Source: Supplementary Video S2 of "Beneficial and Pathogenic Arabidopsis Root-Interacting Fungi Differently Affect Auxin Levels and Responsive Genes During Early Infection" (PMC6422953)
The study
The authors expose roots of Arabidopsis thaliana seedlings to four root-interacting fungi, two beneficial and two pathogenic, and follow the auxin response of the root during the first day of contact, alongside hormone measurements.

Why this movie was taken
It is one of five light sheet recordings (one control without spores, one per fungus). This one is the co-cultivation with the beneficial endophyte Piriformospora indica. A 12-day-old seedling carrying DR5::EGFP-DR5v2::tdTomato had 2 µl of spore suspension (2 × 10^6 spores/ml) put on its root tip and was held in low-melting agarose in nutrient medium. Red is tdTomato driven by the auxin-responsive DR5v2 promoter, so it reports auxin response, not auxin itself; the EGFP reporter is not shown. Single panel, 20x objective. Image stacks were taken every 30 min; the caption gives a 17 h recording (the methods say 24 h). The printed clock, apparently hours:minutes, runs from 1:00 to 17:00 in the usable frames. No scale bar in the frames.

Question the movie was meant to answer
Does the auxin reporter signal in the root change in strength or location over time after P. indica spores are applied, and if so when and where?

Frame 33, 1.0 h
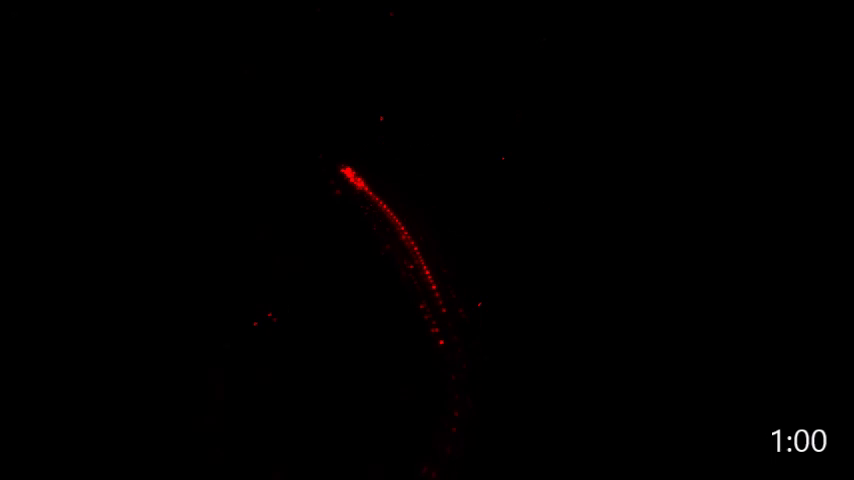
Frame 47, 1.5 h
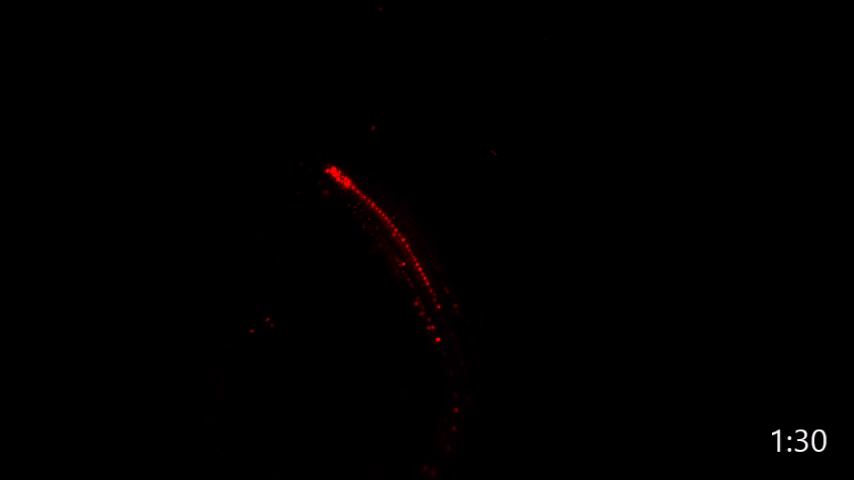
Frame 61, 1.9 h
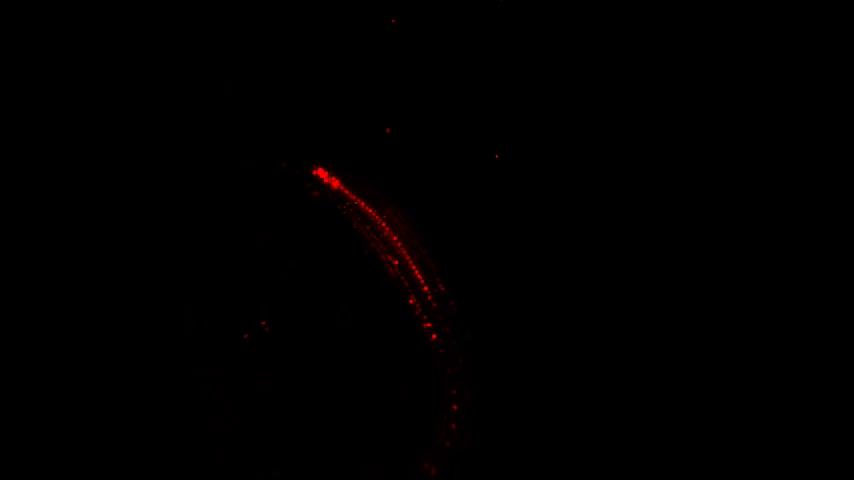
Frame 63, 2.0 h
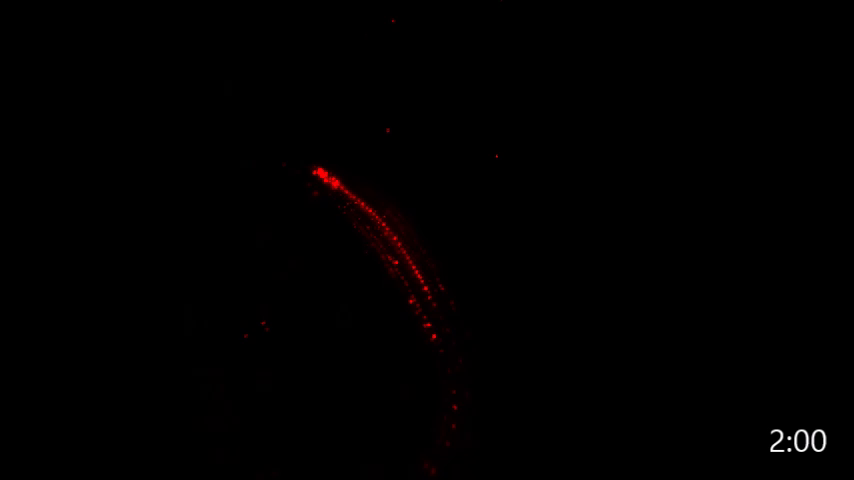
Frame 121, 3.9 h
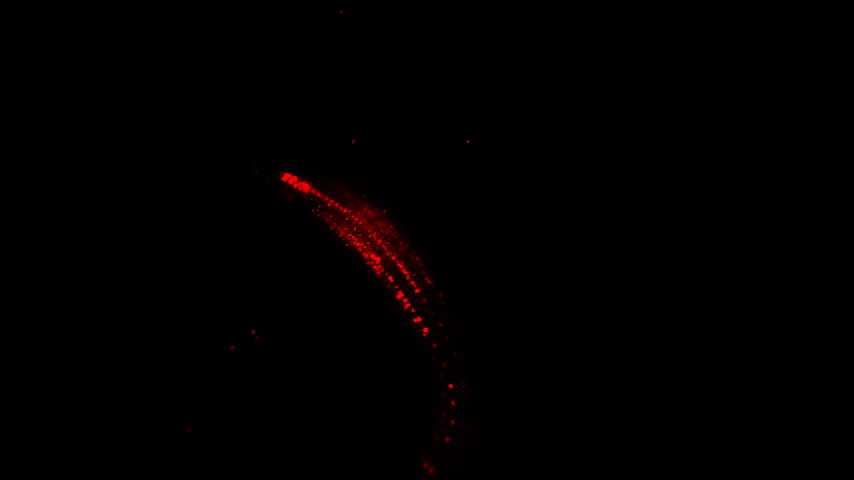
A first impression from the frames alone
A second pole of auxin response forms in outer tissues behind the tip, skipping the flanks next to the apical cluster. Seen: flank nuclei rise on both sides from 1.5-2 h, strongly between 3 and 4 h, and fuse into a saturated band by about 10 h. The flanks immediately behind the apical cluster stay nearly dark, and the band's tipward edge does not advance. Fungal auxin entering evenly from the medium might be expected to light all competent outer cells, including those at the apex. Established: AUX1 and PIN2 carry auxin shootward through lateral root cap and epidermis. Inference: the band marks where returned auxin is retained, or where local synthesis or competence is high, rather than where the spores were placed. The control shows a later, weaker version, so the fungus may advance or amplify an existing programme.

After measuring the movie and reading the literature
Auxin response band forms behind root tip
In the one filmed root given P. indica spores, outer cells switch on an auxin reporter in a band that starts a short way behind the tip and brightens in place; the paper already describes this band, and weaker versions appear in two other filmed roots, one of them without any fungus.

In the one P. indica root filmed, an auxin reporter band does form in outer tissue behind a tip that keeps its own bright cluster. The cause of that band cannot be tested here: there are no replicate movies, killed spores, low-dose auxin or transport mutants.

Along the straightened root, the flanks 90-130 px from the apex rise from grey value 3.9 at 0 h to 12 at 1.5 h, 37 at 3 h and 86 at 5 h. The rise is smooth rather than a 3-4 h step. Before clipping, the half-maximum edge stays at 73-77 px. Fixed thresholds, however, move tipward until about 8 h, so an advancing edge is unsupported rather than excluded. By 10 h, 39% of the band's pixels are at the ceiling and by 17 h 68%, so the fused look is partly display.

The flanks next to the apical cluster are dimmer, not silent. Close to the axis they rise 7- to 8-fold (5 to 41 at 25-33 px, 4 to 27 at 33-40 px), while the band goes from 9 to the ceiling. Silhouettes of two other roots show tissue at that distance; this root's outline was not available.

Weaker flank signal appears in 2 of the 4 other movies. The control builds it from about 4 h at 40-90 px, with the nearest flanks almost unchanged. The A. brassicicola root shows it farther back within 0.5-2.5 h, before its signal is lost; this speaks against early onset being special to P. indica. At 4-5 h the P. indica flank is 8- to 9-fold above the control, one root each, and the authors plot n = 3. All three roots that could be tracked slowed after mounting.

The first reader asked whether uniform auxin gives the same band. In the paper's 5-20 uM IAA series, outer cells near the apex also respond, and at higher doses the lit layer runs almost to the cluster. This argues against even uptake of plentiful auxin. Low doses are untested, and imaging differed. Transport, retention and local synthesis stay unseparated.

The paper already reports the band in the basal meristem and transition zone after a lag of about 1 h, and later brightening in control roots; Figure 3A shows it. Auxin response in this zone is also known for aluminium, through YUC synthesis, and for salt in epidermis. What is left is a description of the dimmer near flanks in one root. Interest is low.

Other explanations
1. Mounting, light or stress response with root-to-root variation and no role for the fungus: about 25%. For: flank signal in control and A. brassicicola roots; 3 of 3 roots with usable tracking slow soon after mounting. Against: 8- to 9-fold difference from the control at 4-5 h, and the authors' n = 3 curves.

2. Uniform uptake of external auxin, no regional preference: about 15%. Against: in Figure 2B, at 5-20 uM IAA for 24 h, flanks near the apex also light up, and at 10-20 uM the lit outer layer runs almost to the cluster. For: at 5 uM the brightest outer nuclei are far back, and in this movie the near flanks do rise 7- to 8-fold. Low doses are untested, and the figure is widefield with one image per dose.

3. Gravity or bending asymmetry as the main cause: about 5%. For: curved root, concave flank leads. Against: both flanks rise for 17 h.

4. Optical artefact as the source of the band: about 5%. The fused look and part of the edge shift are display clipping. A 22-fold rise at 90-130 px by 5 h with a still sharp apical cluster is hard to get from focus drift.

AUX1/PIN2 return flow, local TAA1/YUC synthesis and regional competence are not separated by any test here.

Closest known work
NEAREST: PMC6422953 (source, opened): same movie, same band, same zone, same lag. Left as new: only a description, in one root, of the dimmer flanks beside the cluster and the constant half-maximum edge before clipping.
PMC5065128 (opened, passages): aluminium raises DR5rev:GFP in the root-apex transition zone within 2 h, dependent on YUC auxin synthesis and ethylene signalling. Same zone, similar hours; different trigger, with genetics.
PMC7997360 (opened, passages): R2D2 shows more auxin in epidermis of late division and transition zone under salt, dependent on ethylene signalling; abiotic, 48 h.
PMC6219587 (abstract only): Trichoderma on PDA raises DR5:uidA in root tips; different fungus, days.
PMC4809282 (abstract only): Trichoderma peptaibols disturb root auxin and inhibit growth.
PMC3808330 (abstract only): P. indica targets the maturation zone of Chinese cabbage roots.

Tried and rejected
Edge invading tipward: not supported by half-maximum before clipping (73-77 px, 1.5-5.5 h), but fixed thresholds do move tipward to about 8 h, as uniform brightening of a sloping profile would also give; not fully excluded. Dark flanks as empty space: unlikely from silhouettes of two other roots, untested in this root. The first flank window included background near the narrow tip; repeated at 8-14 px from the axis, the gap stayed but the near flanks rose 7- to 8-fold. Spliced frames: the 15-frame holds are single time points. A check was cropped wrongly and replaced by a check. The V. dahliae centreline fit failed after 1 h and is not used. M. hyalina was viewed only at raised gain and not measured.

